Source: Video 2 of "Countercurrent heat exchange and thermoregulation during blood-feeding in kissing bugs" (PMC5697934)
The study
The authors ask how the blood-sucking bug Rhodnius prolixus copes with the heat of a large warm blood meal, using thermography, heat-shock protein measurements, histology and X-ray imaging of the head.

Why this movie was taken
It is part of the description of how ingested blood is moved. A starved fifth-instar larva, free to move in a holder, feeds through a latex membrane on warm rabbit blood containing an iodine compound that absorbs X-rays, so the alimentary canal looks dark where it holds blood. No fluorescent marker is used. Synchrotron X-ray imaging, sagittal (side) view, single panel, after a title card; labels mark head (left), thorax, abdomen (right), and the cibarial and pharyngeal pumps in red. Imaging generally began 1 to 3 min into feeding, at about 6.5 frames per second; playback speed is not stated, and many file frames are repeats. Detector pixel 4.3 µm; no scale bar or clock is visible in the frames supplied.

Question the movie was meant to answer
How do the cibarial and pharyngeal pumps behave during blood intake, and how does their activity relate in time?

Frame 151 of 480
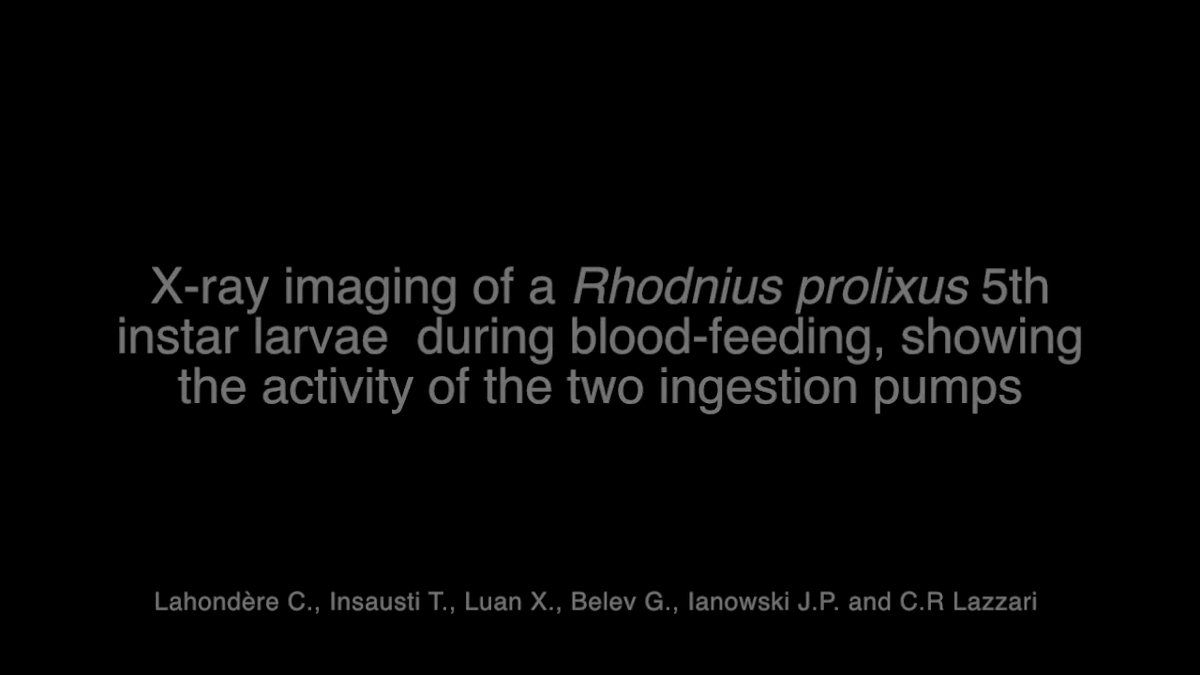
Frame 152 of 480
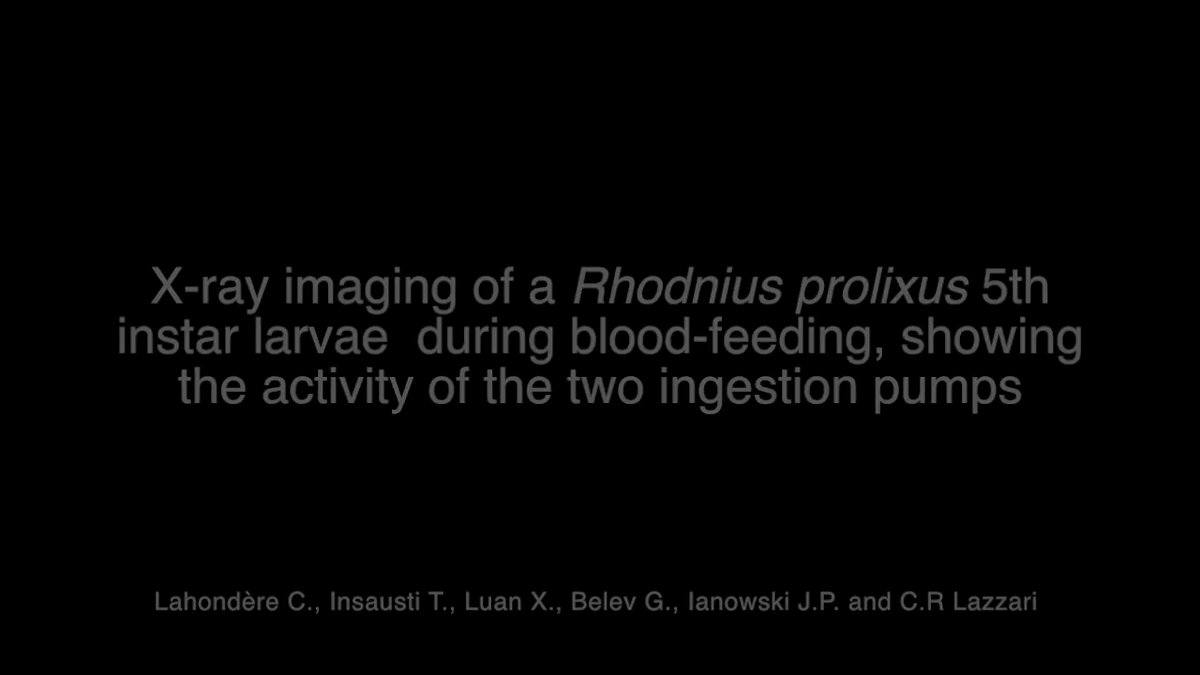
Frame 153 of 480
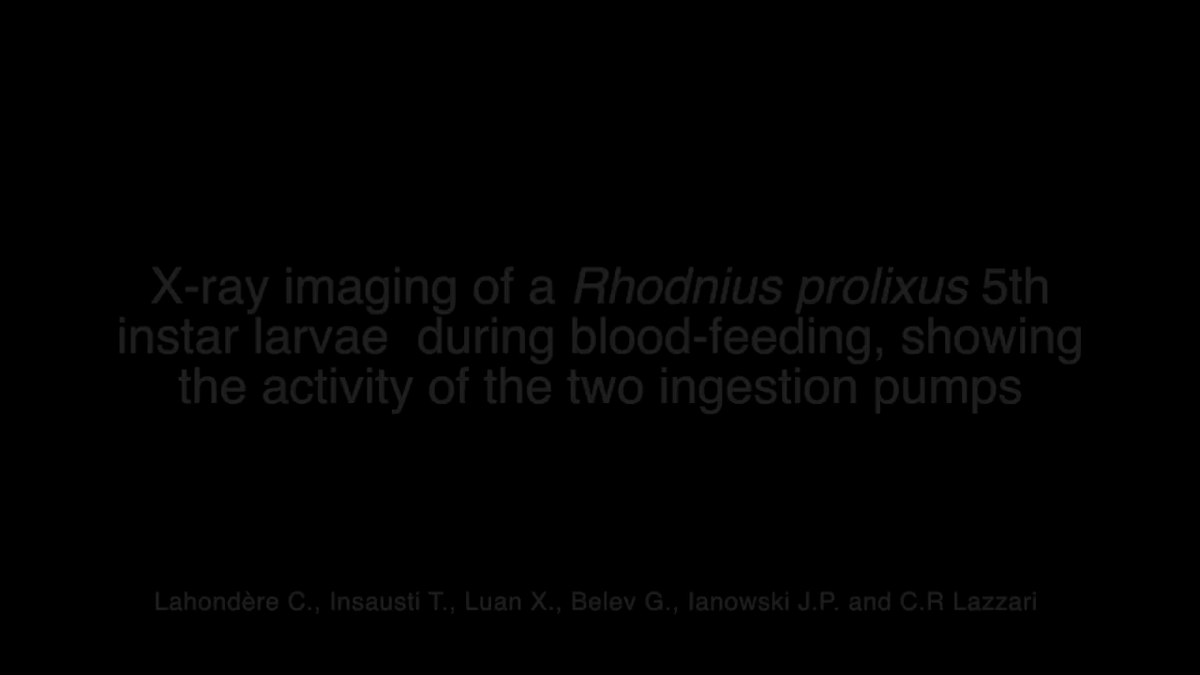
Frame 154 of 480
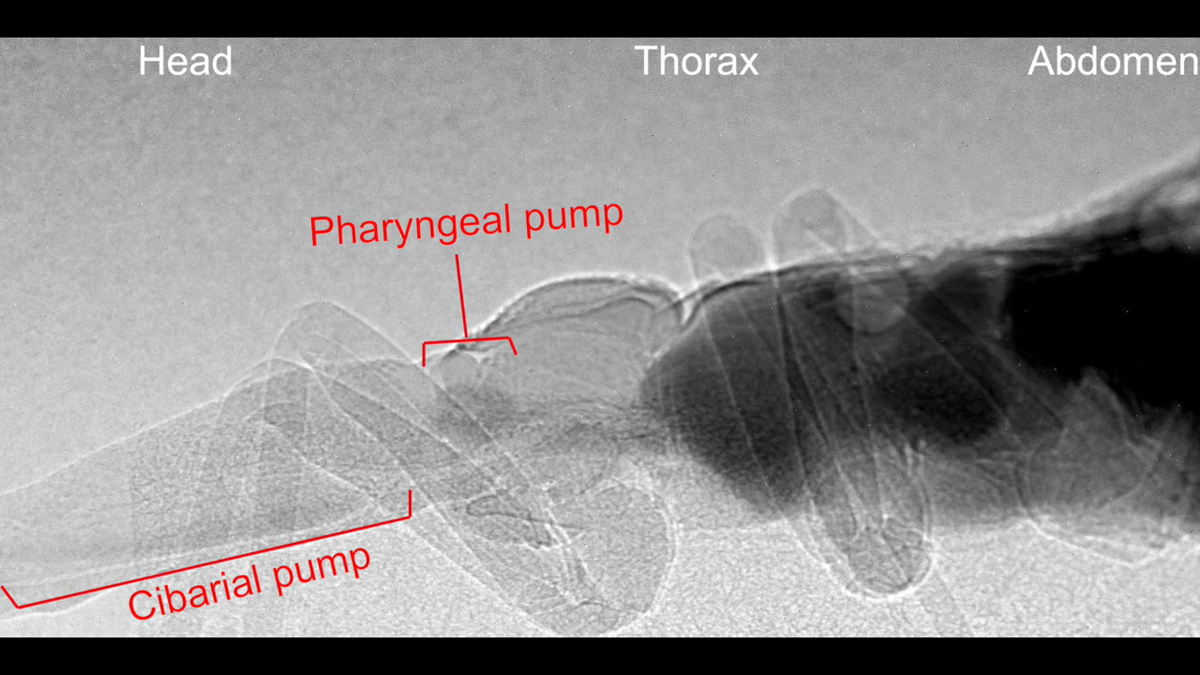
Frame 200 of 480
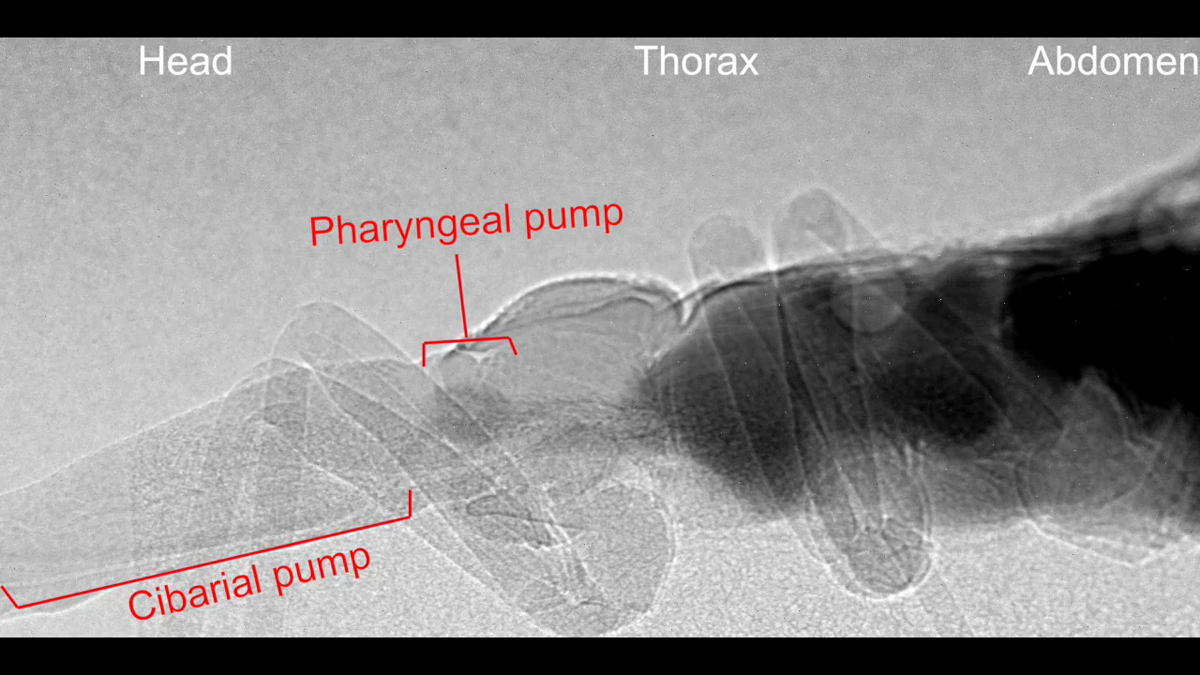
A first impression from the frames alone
The front lower corner of the abdominal blood mass retreats steadily across several pump strokes. Seen: in the first images (154, and the same image at 195 and 246) the opaque mass has a steep front edge that reaches down almost to the apex of the pale lobe beneath it. Later in the pass (186, and the replays at 224, 234 and 272) this corner has been cut back into a slope and the tissue below it is paler. Nearby leg and cuticle outlines stay almost in place. In the images supplied the change goes one way and does not follow the fill–empty cycle of the cibarium. The earlier notes mention the darkening upper gut and the fading thoracic core, but not this retreat. Inference: the ventral gut wall is probably contracting or lifting at the entrance to the abdominal store, pushing blood upward, forward or back. If so, the midgut handles the meal actively while it is still being swallowed. Shallow rotation of the abdomen is the main alternative.

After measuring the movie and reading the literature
Bug's gut squeezes blood backward while still drinking
In one kissing bug filmed while drinking, the front corner of the blood mass in its body was pulled back locally within about half a second, and in a second movie nine out of nine squeezing waves ran backward along the filling stomach, about one every four seconds; that the two are the same process is likely but not shown.

First, what could not be tested: whether gut muscle causes the retreat. It is one event in nine images, without recovery, muscle signal or muscle block.

A kissing bug fills its anterior midgut, the crop, with two pumps in its head, and the source paper treats blood movement as their work. The first reader saw the front lower corner of the nearly opaque blood mass, at the thorax-abdomen junction, being cut back.

The change is real but brief. The X-ray part is nine images looped about eight times. The corner is unchanged for four images, then retreats 21-26 pixels, depending on threshold, over images 5-8; the corner box goes from 17.5 to 34.3 with replay scatter below 0.1. At the weakest threshold the edge falls back at image 9. 'Steady' is therefore wrong, and the pale lobe below does not brighten. Ventral cuticle is almost still and the dorsal outline rises about 2 pixels, so tilt does not explain it. The cibarium fills twice meanwhile. While the corner loses absorption, the dorsal front edge and back gain it, so blood is probably moved up and forward; amounts are uncertain near black.

Video 3, a dorsal view, shows the same organ for 243 different images. Ring-like thinning starts at the front of the thoracic crop and runs rearward. Nine of nine waves pass six points along one edge in front-to-rear order, spaced 24.75 +/- 2.3 images, about 3.8 s, and cuticle motion is not locked to them. Control boxes outside the crop lack the rhythm. Midline points are uninformative and the rear upper edge ambiguous, so the count rests on one edge of one recording.

In Video 2 thinning also passes rearward through the thoracic crop, but the corner starts to empty before that patch could reach it. The corner may belong to a preceding wave, be a local contraction, or be passive reshaping. I put active contraction at about 70%.

The passages, Methods, supplements and Figures 5, 6 and 7 examined show no crop movement; Figure 6 plots only the head pumps. The nearest paper, PMC4405368, describes rearward crop waves and local contractions near abdominal segments II-III in Rhodnius after feeding; serotonin, which rises within 5 min of feeding, stimulates crop contraction (PMC4436800). What is left as new is their timing during ingestion, in the thorax, in one recording with nine waves and a second with partial support. Older closed papers may already mention it. A longer side view of the junction, with crop muscle relaxed, would decide.

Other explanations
Passive reshaping of a slack sac by incoming blood, haemolymph pressure or body-wall movement (about 18%). For: the dorsal outline rises about 2 px while the corner empties, and there is only one event. Against: ordered rings in the same organ in Video 3, though in another view and recording.
Abdominal rotation or tilt (about 5%): cuticle moves 2 px or less against an edge shift of 21-26 px.
Pump stroke or aliasing (about 3%): two cibarial fillings during a one-way change. A signal near 6.5 Hz could look slow at this frame rate; no faster recording exists to exclude it, but nine ordered waves make it unlikely.
Display, beam or loop artefact (about 2%): replays identical, beam change small.
Overlying pale organ pushing blood aside (about 2%): not fully excluded.

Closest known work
Nearest: PMC4405368 (opened, passages). In Rhodnius, anterior-midgut (crop) peristaltic waves seen through the dorsal cuticle; number said to increase immediately after ingestion, citing Maddrell 1964; complete waves run anterior-posterior; 'local contractions (usually observed at segments II and III)' noted but not counted. Same: organ, species, direction, local contractions near the front of the abdomen. Different: light, abdomen only, 15-240 min after the meal or after injection. Left as new: rearward waves starting in the thoracic crop during ingestion itself, with spacing and travel time, and one local retreat at the thorax-abdomen junction.
PMC4436800 (opened, passages): serotonin rises within 5 min of feeding and stimulates anterior midgut contraction; a mechanism, not a recording during ingestion.
PMC8426621 (opened, passages): serotonin and diuretic peptides stimulate anterior midgut contraction.
PMC5861067 (opened, passages): X-ray of mosquito drinking, head pumps; gut modelled at ambient pressure.
PMC7947236 (abstract opening only): midgut peristalsis after a meal in Rhodnius, RNAi.
PMC3390896 (abstract opening only): myoinhibiting peptides in Rhodnius.

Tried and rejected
Rigid tilt, beam fluctuation and compression noise as causes: rejected. 'Steady retreat from frame 154': rejected, onset at image 5. 'Tissue below becomes paler': not supported. One wave joining thoracic crop and corner in Video 2: not supported by timing.
Results that went against or did not help: threshold-30 contour falls back to 56.7 px at image 9. Midline boxes in Video 3 gave weak or disordered lags (r 0.15-0.65; one lag was -4), as the crop is too dark there; the two rearmost upper-edge boxes had ambiguous lags (+10, -13; r 0.63); the strongest single frequency at several rear points is 0.51 Hz, about twice the wave rate. The wave count therefore rests on one edge only. The first, uncorrected Video 3 signal correlated with cuticle drift (0.72, -0.74); after detrending and illumination correction this vanished (|r| 0.13 or less). Peaks near image 0-20 and a random-shift null of 18% for single waves are noted. Pharyngeal box too noisy to use.

